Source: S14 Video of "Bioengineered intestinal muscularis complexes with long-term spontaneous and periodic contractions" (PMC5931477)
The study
The authors isolate cells from the smooth muscle layers of the small intestine (intestinal muscularis cells, a mixed population) of 3 to 7-day-old mice, culture them in a serum-free "muscularis medium", and use drugs to ask which cell types take part in any contractile activity.

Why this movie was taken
It tests tetrodotoxin (TTX), a blocker of nerve signals, on non-GFP mouse cells at day 28 of culture. Grey-level phase contrast, no fluorescent marker, 40x, room temperature (22 to 25°C). Four clips play in sequence, at 2x speed: before (file time 0:00–0:23) and after (0:23–0:45) 10 μM TTX, then before (0:46–1:09) and after (1:09–1:31) 400 μM TTX. "After" clips were taken immediately after 5 min with the drug at 37°C, so there is a gap in real time. Arrows mark the cell clusters whose image intensity was measured over time. No scale bar or clock is visible in the frames checked; each field covers about 3.7 mm².

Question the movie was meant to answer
Does TTX change the movement of the cell clusters, and does this depend on dose?

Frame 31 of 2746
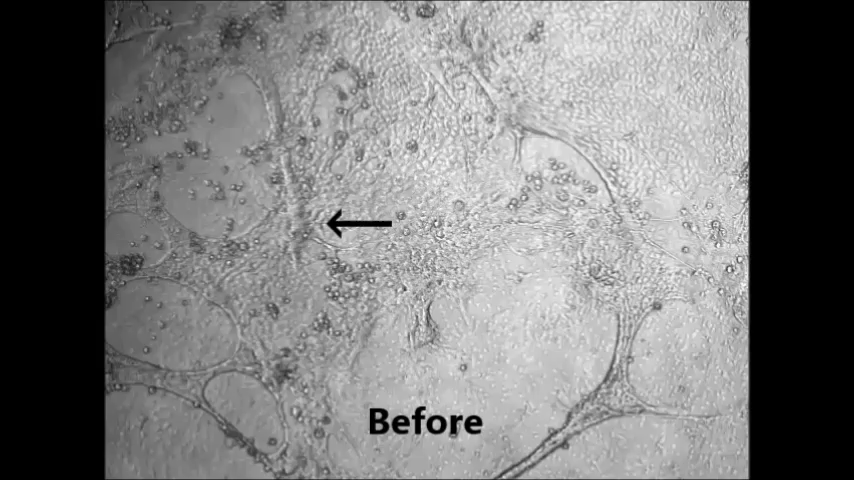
The muscularis cells have spent 28 days rebuilding themselves into a connected sheet, and this pre-drug clip records their baseline before 10 μM TTX. In intact gut, interstitial cells of Cajal (ICC) generate slow waves using calcium release and calcium-activated chloride channels. This depolarization spreads through gap junctions to smooth muscle, where L-type calcium channels admit calcium and myosin shortens the cell. Enteric neurons adjust the strength and pattern of contraction. TTX blocks voltage-gated sodium channels and so silences most neuronal action potentials. Movement that survives it would point to a muscle or ICC origin, while lost movement would suggest neural drive. At 400 μM, far above usual blocking doses, resistant sodium channels or off-target effects become possible.

Here the cells form dense multilayered patches joined by thick cords that curve around bare spaces, including a three-armed junction drawn out into taut-looking strands. That shape suggests the tissue has compacted under its own tension, a mechanical link that could let one contracting cluster tug its neighbours. The rounded cells scattered on top are probably loosely attached or dying. Phase contrast cannot separate muscle, ICC, neurons and glia, and one frame cannot show whether the arrowed cluster is contracting.

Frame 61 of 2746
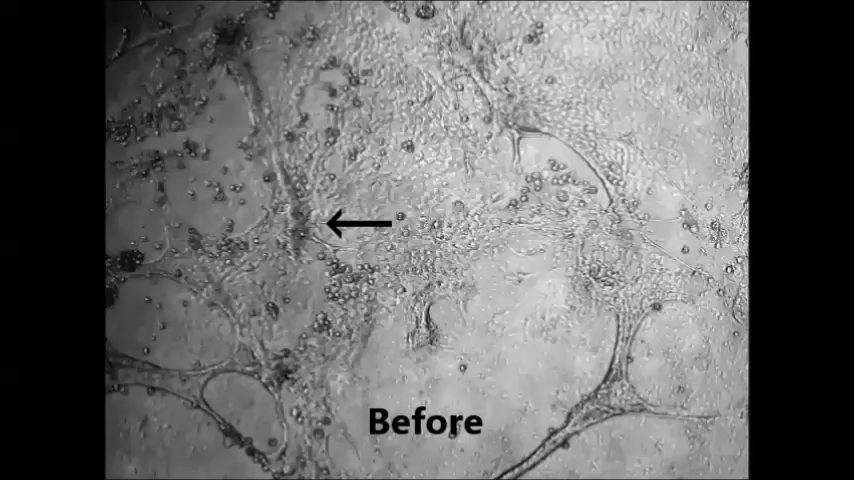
The muscularis network contracts on its own before any TTX, at more than one site. After about 1 s of real time with little movement, the cord running up from the arrowed cluster is pulled toward the dark cluster at its far end and its upper bow flattens, while rounded cells beside it shift the same way. In the same fraction of a second the cord bordering the cell-free loop across the sheet, roughly 0.8 mm away, also loses its bow, and the arrowed cluster darkens as its cells crowd together. The three-armed junction stays put, so these are local forces rather than stage drift, and they support the earlier idea that cords transmit tension.

The near-simultaneous shortening of separate sites suits a phasic smooth muscle twitch, probably calcium entry activating myosin in electrically coupled cells, though a shared trigger would look the same. Whether ICC pacing, the muscle itself or neurons triggered it remains open. The earlier field-wide darkening is an exposure change, not contraction, and could confound intensity measurements.

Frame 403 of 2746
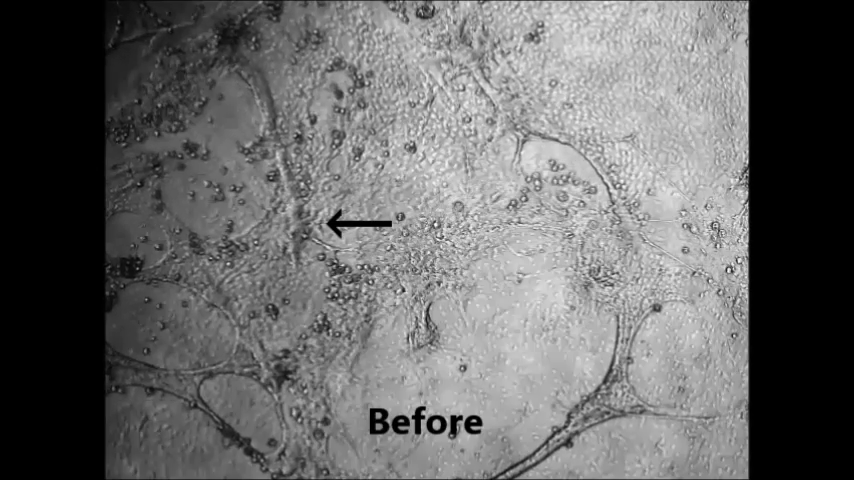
The muscularis network beats steadily before drug. The arrowed cluster draws together and relaxes eight more times over this 23 s of real time, about once every 2.6 s, and is at rest here. Most beats slide the cord above it toward the arrowed cluster, and the cord returns each time, so the shortening is reversible and the recoil elastic. Three times, near 3, 15 and 21 s, the cord is instead dragged the other way as the dark cluster at its far end gathers, with tissue bordering the nearby cell-free loops. That cluster is therefore a contractile centre of its own, firing less often. The far cord across the sheet also shortens about six times, sometimes before the arrowed cluster and sometimes after, while the three-armed junction shifts by less than 0.01 mm.

Relaxation probably follows calcium removal and myosin dephosphorylation, with the stretched attachments restoring the cord. So regular a beat fits a pacemaker, possibly ICC, but rhythmically bursting neurons or intrinsically active muscle could do the same. Several sites with differing rates suggest more than one pacemaker, only loosely coupled.

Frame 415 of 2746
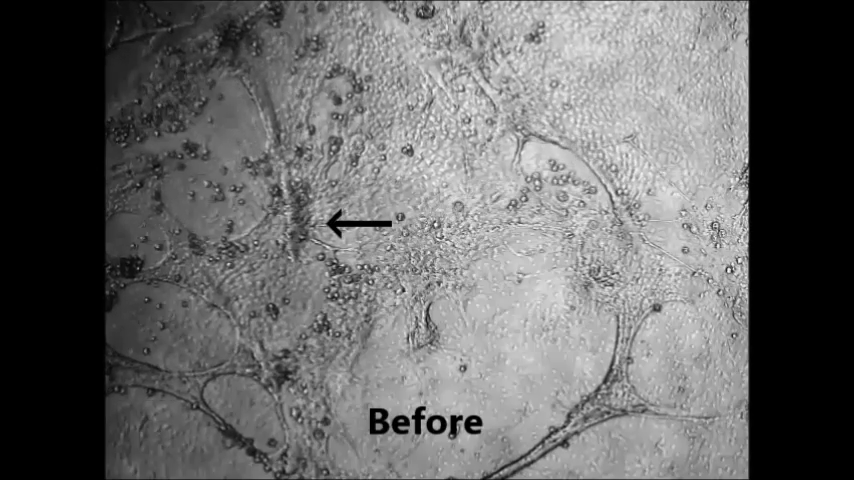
The muscularis network begins a new contraction from rest, still before drug, with the arrowed cluster as its apparent centre. The tissue barely moves at first, then most of the shortening comes within about 0.3 s of real time and holds for the remaining 0.4 s. The cord straightens as its lower part and attached rounded cells slide toward the cluster. Cells just beyond the cord shift less and more distant ones hardly move, so the pull weakens with distance. The cluster darkens as cells crowd into it, while streaks radiating into the neighbouring sheet suggest stretched tissue.

This pull runs opposite to the first one, which was toward the cord's far end, so the same cord is worked by a contractile site at each of its ends. Smooth muscle in the arrowed cluster, or in the cord beside it, is probably activated almost synchronously, by gap-junction coupling or a shared trigger. The onset is fast for smooth muscle at room temperature, but neither its speed nor its location separates ICC, intrinsic muscle or neuronal triggering.

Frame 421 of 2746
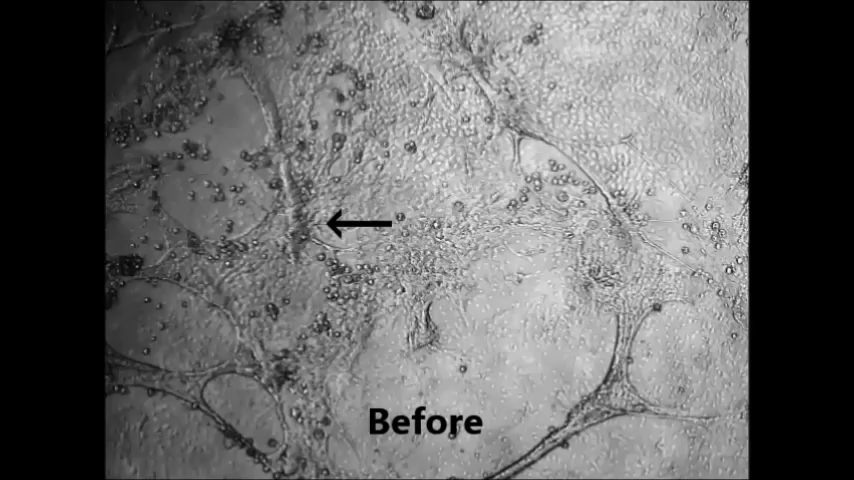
The far centre now joins the contraction. Within about 0.4 s of real time, while the first cord stays fairly straight, the cord bordering the cell-free loop across the sheet loses its bow. The tissue at its upper end gathers into a denser knot. This site is roughly 0.8 mm from the arrowed cluster and follows it by a few tenths of a second in this beat.

The delay and the local gathering argue against a purely passive tug from the arrowed cluster. Excitation probably spread through coupled muscle or ICC, though stretch activation, a shared neuronal trigger or independent firing could also explain the sequence; in earlier beats the far cord sometimes came first. Rounded cells beside the first cord shift back along it, away from the arrowed cluster, which looks less crowded, so that cluster is probably starting to relax. The rim of a cell-free loop beyond the arrowed cluster also deforms, yet the three-armed junction stays still, so the response remains regional.

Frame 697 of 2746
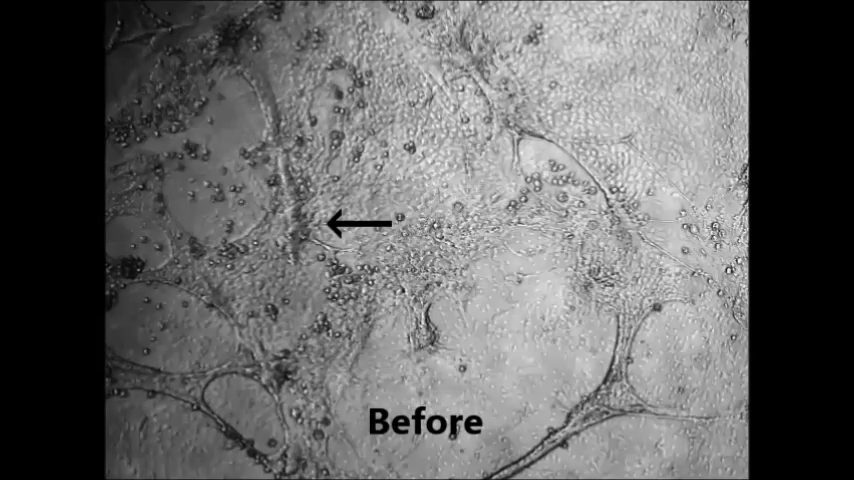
The muscularis network keeps a regular beat to the end of the pre-drug clip. Over this 18 s of real time the arrowed cluster draws in seven more times, again about every 2.6 s, and has just finished a beat here. For this stretch the far cord is nearly in step, usually shortening within about 0.7 s after the cluster, though it misses at least one beat. Earlier it sometimes led, so the phase between the two sites drifts rather than staying fixed. The dark cluster at the upper end of the first cord gathers clearly three times, at about 1, 14 and 17 s, and pulls the cord back toward itself between the arrowed cluster's beats.

A stable rhythm at one site, a partner whose phase drifts, and a slower third site fit several ICC or muscle pacemakers with loose coupling. Separate neuronal bursts remain possible.

The whole clip holds 17 beats of the arrowed cluster, about 23 per minute, with no run-down before TTX. With so regular a baseline, a quiet spell of many seconds after drug would be meaningful.

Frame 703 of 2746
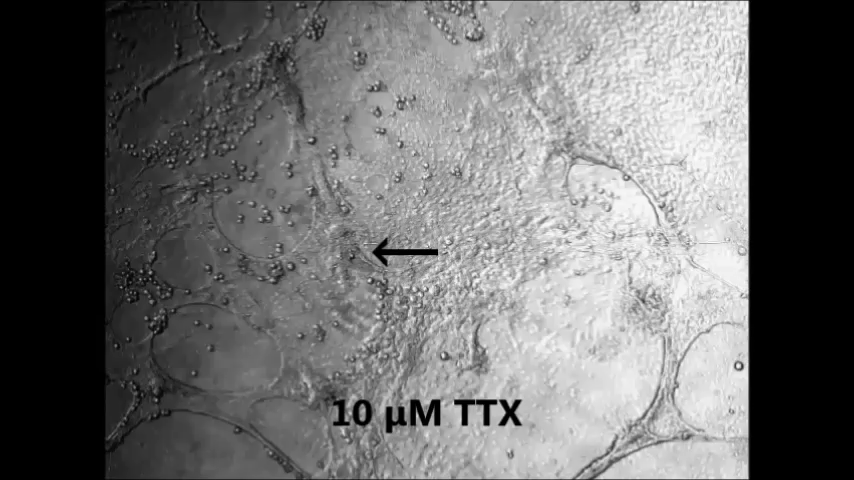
The muscularis network has come through 5 minutes with 10 μM TTX at 37°C structurally intact. The same cords, cell-free loops and three-armed junction are present, all offset together because the dish was repositioned. Many loosely attached rounded cells have gone from the loop beside the far cord, probably washed off by handling.

Relative to those landmarks, the cord above the arrowed cluster runs straighter than at the end of the pre-drug clip and is drawn toward the dark cluster at its far end, while the far cord is bowed again and the arrowed cluster looks loose. The dark cluster is therefore probably shortened, as it was repeatedly before drug, although changed resting tension could look similar in a single instant. Neither block nor persistence can be claimed until that cord moves.

In other work, this dose far exceeds what silences most neuronal sodium channels, though Nav1.8 and Nav1.9 are relatively resistant [PMC5852500], and Nav1.9 is found in some enteric neurons [PMC10187076]. L-type calcium channels and ICC pacemaking should be spared, so renewed cycling would favour a non-neuronal drive. The strongly altered illumination makes displacement safer evidence here than raw brightness.

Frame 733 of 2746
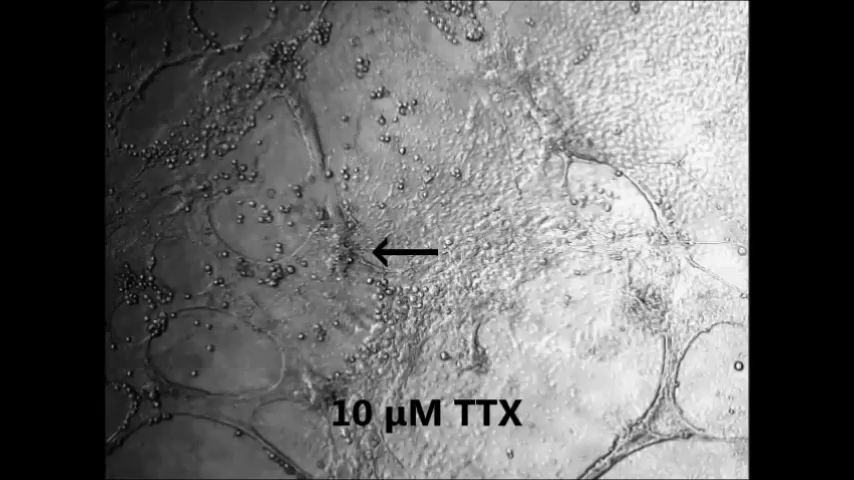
The muscularis network still contracts after 10 μM TTX, with all three centres active again. Within about 0.7 s of real time, tissue at the far cord's upper end draws together, and the cord above the arrowed cluster slides away from the dark cluster that had been holding it. This first slide is best read as that upper centre relaxing. The slide then slows. In the last 0.3–0.7 s it speeds up sharply: the arrowed cluster darkens as cells crowd in, and a gap opens beside the stretched cord. A rounded cell riding on that cord travels roughly 0.13 mm in all, while the three-armed junction stays put.

Action potentials using TTX-sensitive sodium channels are therefore probably not required for this contraction, which favours ICC or muscle drive with calcium entry activating myosin. TTX-resistant neurons remain possible, and one contraction gives no rate. The cluster's shortening here follows the far site's by more than a second, again showing that their order is not fixed, as expected of loosely coupled pacemakers. The straight cord seen at the start was shortening at its upper end, now released.

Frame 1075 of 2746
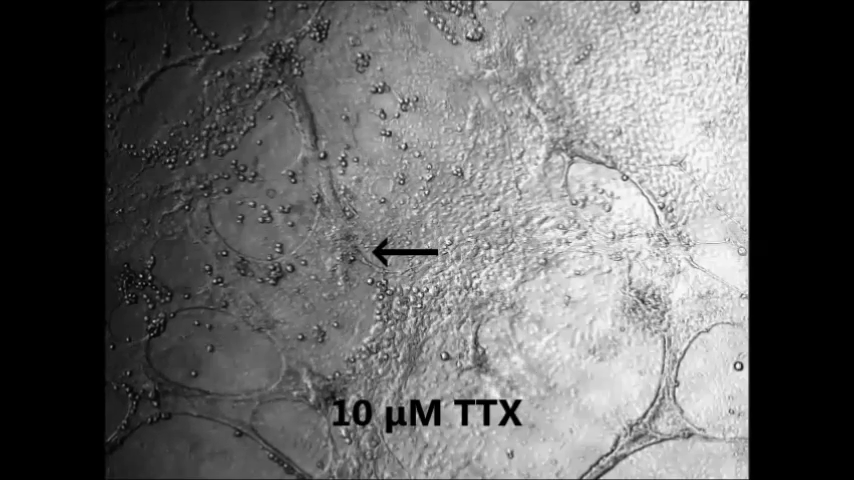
The muscularis network keeps beating in 10 μM TTX, so the last note's contraction was not a residual twitch. Over this 23 s of real time the arrowed cluster completes six more contractions, spaced about 3.3 s apart, relaxing fully between them. The far cord shortens about seven times, sometimes with the cluster and sometimes between its beats. Twice, near 4–6 s and again over the last 2–3 s, the dark cluster at the upper end of the first cord gathers and drags the cord and its rounded cell about 0.14 mm away from the arrowed cluster, stretching it open; the cord is only starting to come back here. The three-armed junction barely moves.

Repeated contraction at three sites makes a drive independent of TTX-sensitive action potentials more likely, probably ICC pacing or intrinsically active muscle. Full recoil implies that calcium removal and myosin dephosphorylation also continue. The drifting order of the sites still looks like loose coupling. The arrowed cluster's beats are about a quarter farther apart than before drug; slight inhibition could do this, but so could cooling from 37°C, handling or a fluctuating rhythm.

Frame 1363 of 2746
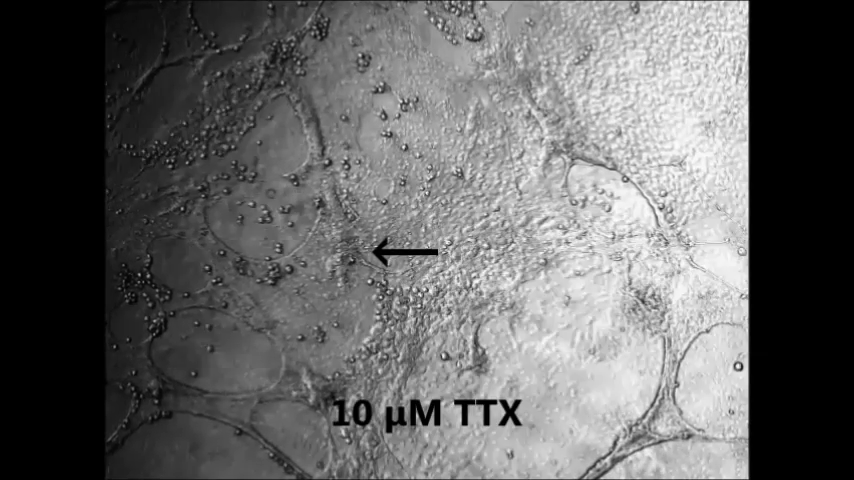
The muscularis network beats on to the end of the 10 μM TTX clip. Over this 19 s of real time the arrowed cluster contracts about six more times, still roughly 3.3 s apart, and the far cord shortens clearly four times, at about 3, 9, 12 and 18 s, mostly between the cluster's beats. Near 14 s the dark upper cluster gathers and drags the first cord toward itself, and the arrowed cluster's beat at that moment is weak, as though stretched by its neighbour. Here the last beat is about 2 s past: the arrowed cluster has loosened and its cord is back in its relaxed, bowed path.

Sites that drift in and out of alternation fit weakly coupled ICC or muscle pacemakers better than one shared trigger. The clip holds about 13 beats of the arrowed cluster, roughly 18 per minute against 23 before drug, with shortening of similar size. Drive through TTX-sensitive neurons therefore looks unnecessary for the cycling. The modest slowing may reflect the drug, but cooling after 37°C, handling or rhythm variation cannot be excluded without a vehicle control.

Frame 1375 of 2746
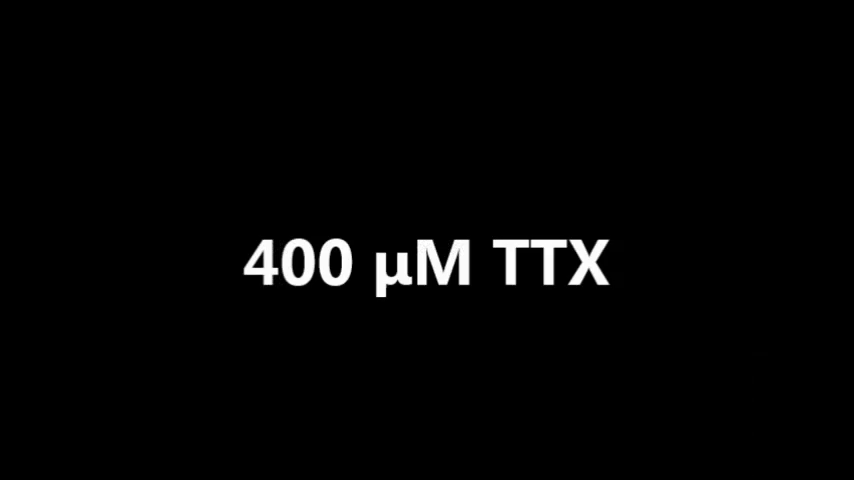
The muscularis tissue shows nothing new here. The 10 μM clip ends with the arrowed cluster and its cord relaxed between beats, unchanged over its last 0.1 s or so of real time, and a title card then introduces the 400 μM pair. The next beat would have been due about 1 s later, so the blank interval is not a loss of activity.

The higher dose asks a different question. In other work, Nav1.8 and Nav1.9 resist doses of TTX that block most neuronal sodium channels [PMC5852500], and half-block is generally put at tens of micromolar, so 400 μM should silence most of the neuronal sodium current that could have survived 10 μM. Cycling that persists would make neuronal drive much less likely. A loss would be harder to read, because resistant neurons, sodium channels in muscle or ICC, off-target effects and the drug's vehicle could all contribute. The next clip should be a fresh pre-drug baseline, needed because activity may differ between fields or recordings.

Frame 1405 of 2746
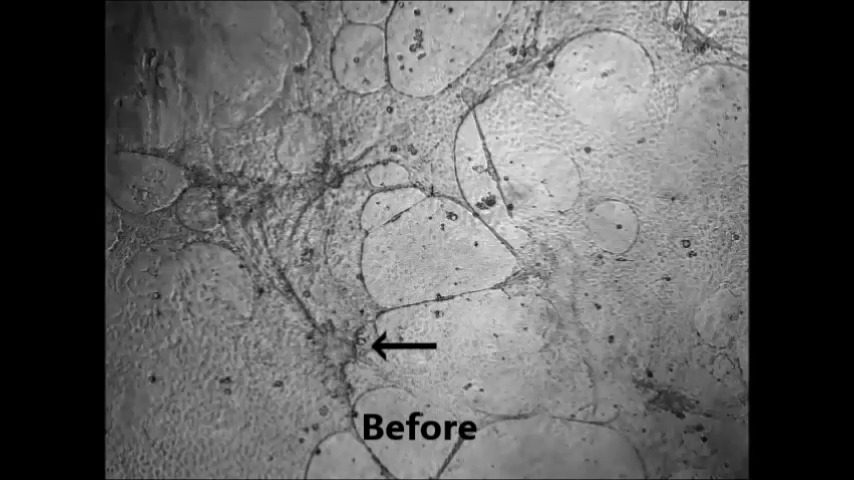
A different stretch of muscularis tissue now supplies its own baseline before 400 μM TTX, and it shows no visible contraction over about 0.3 s of real time. Cords, loop rims and rounded cells keep their positions, but contractions in the previous field were 2–3 s apart, so this doesn't indicate inactivity.

The cells have built the same kind of network, with dense cords bordering rounded, sparsely covered spaces. The arrowed cluster lies where a bundle of strands from a thicker band of tissue converges, so it is probably a mechanical node. Two nearly straight cords meet at the pointed corner of the large central loop, and the neighbouring sheet is streaked toward that corner. This suggests concentrated tension, either resting tone or a contraction already held, which only later movement can distinguish.

The earlier landmarks and their loosely phased centres don't carry over, so the 400 μM effect must be judged against this field's own activity.

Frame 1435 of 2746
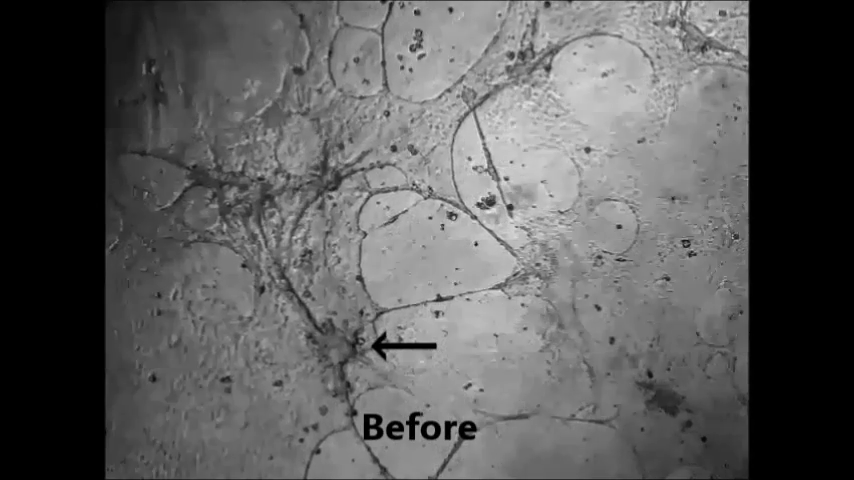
The muscularis network contracts and largely relaxes in one brief cycle, giving this field its own pre-drug baseline. Within about 0.7 s of real time, mostly in the first 0.3 s, the dense knot in the thicker band gathers and moves roughly 0.08 mm, while the arrowed cluster darkens and the bundle joining them tightens. The small loop beside the knot flattens, and the rim of a loop farther away is drawn toward the knot. The shortening holds briefly; over the last 0.7 s the knot slides nearly back and the arrowed cluster loosens with it. As they relax, a separate cluster at the field's far edge, about 1.4 mm away, bunches into a compact mass, roughly 1 s behind the knot.

The near-simultaneous shortening of knot and arrowed cluster suggests tightly coupled muscle, or one trigger reaching both sites, though the bundle could also transmit some of the pull. The delayed far-edge contraction is too late for a passive tug, so excitation may have spread across the sheet, or a second centre fired by itself. Such a short twitch fits a brief burst of calcium entry, with stretched loops helping recoil. The trigger could still be ICC, muscle or neurons.

The central loop's pointed corner stays taut and still, so the tension noted there is probably resting tension rather than a held contraction.

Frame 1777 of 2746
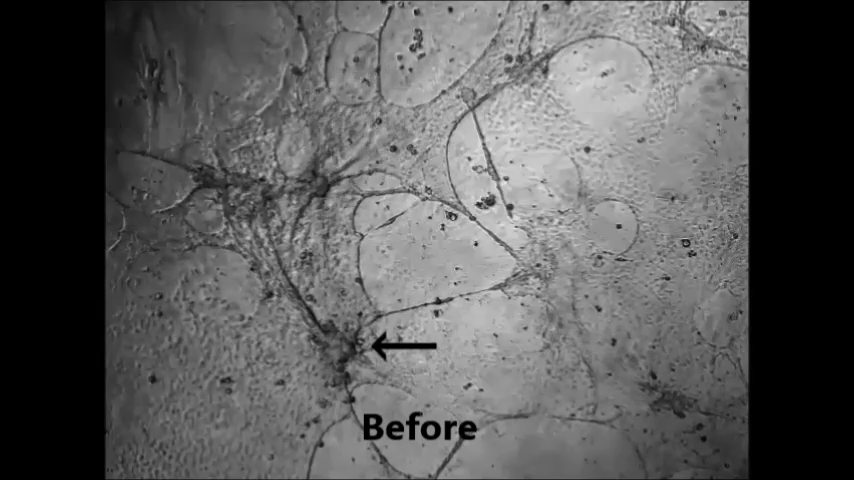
The muscularis network beats regularly through this pre-drug baseline, so the twitch in the last note was one of a series. Over 23 s of real time the dense knot is pulled in and released nine more times, once every 2.6 s or so, moving 0.05–0.1 mm each time and flattening the small loop beside it; it is just past the peak of the latest pull here.

The arrowed cluster contracts with every one of these beats, within about 0.3 s of the knot, and relaxes with it. The far-edge cluster also follows nearly every beat, about 1 s later. So steady a delay suggests the sites share one rhythm, with excitation probably spreading from the knot's side through coupled muscle or ICC; over roughly 1.4 mm that would be a little over 1 mm per second. Coupled pacemakers running at the same rate with a fixed lag, or a neuronal trigger, would look alike.

The pointed corner of the central loop is not purely passive: about four times, tissue there gathers and darkens and shifts roughly 0.02 mm, then loosens. It joins only some beats, so this small site is probably excited less reliably. The even beat gives a firm baseline against which to judge 400 μM TTX.

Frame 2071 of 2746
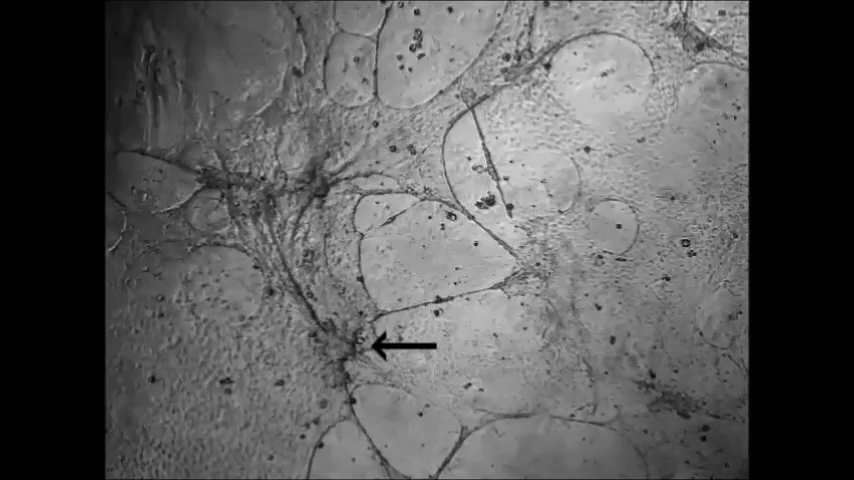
The muscularis network completes seven more knot contractions before 400 μM TTX and is starting an eighth here, so this baseline ends without run-down. Beats still come about every 2.6 s, giving 17 in the clip, roughly 23 per minute. The pull also moves the loop walls on the knot's far side, so force reaches well beyond the bundle.

The arrowed cluster again contracts with each knot beat, and has only begun to tighten now because the new beat has just begun. The far-edge cluster keeps its lag of about 1–1.3 s, but after the last complete knot beat it fails to bunch up. A dropped beat at the end of a lengthening delay resembles conduction that sometimes fails, though a separate, slightly slower pacemaker there would also skip. The central loop's corner gathers three more times.

The "Before" label has gone, but even loosely attached cells are in place, so this is probably the clip's last instant. It says nothing about the drug.

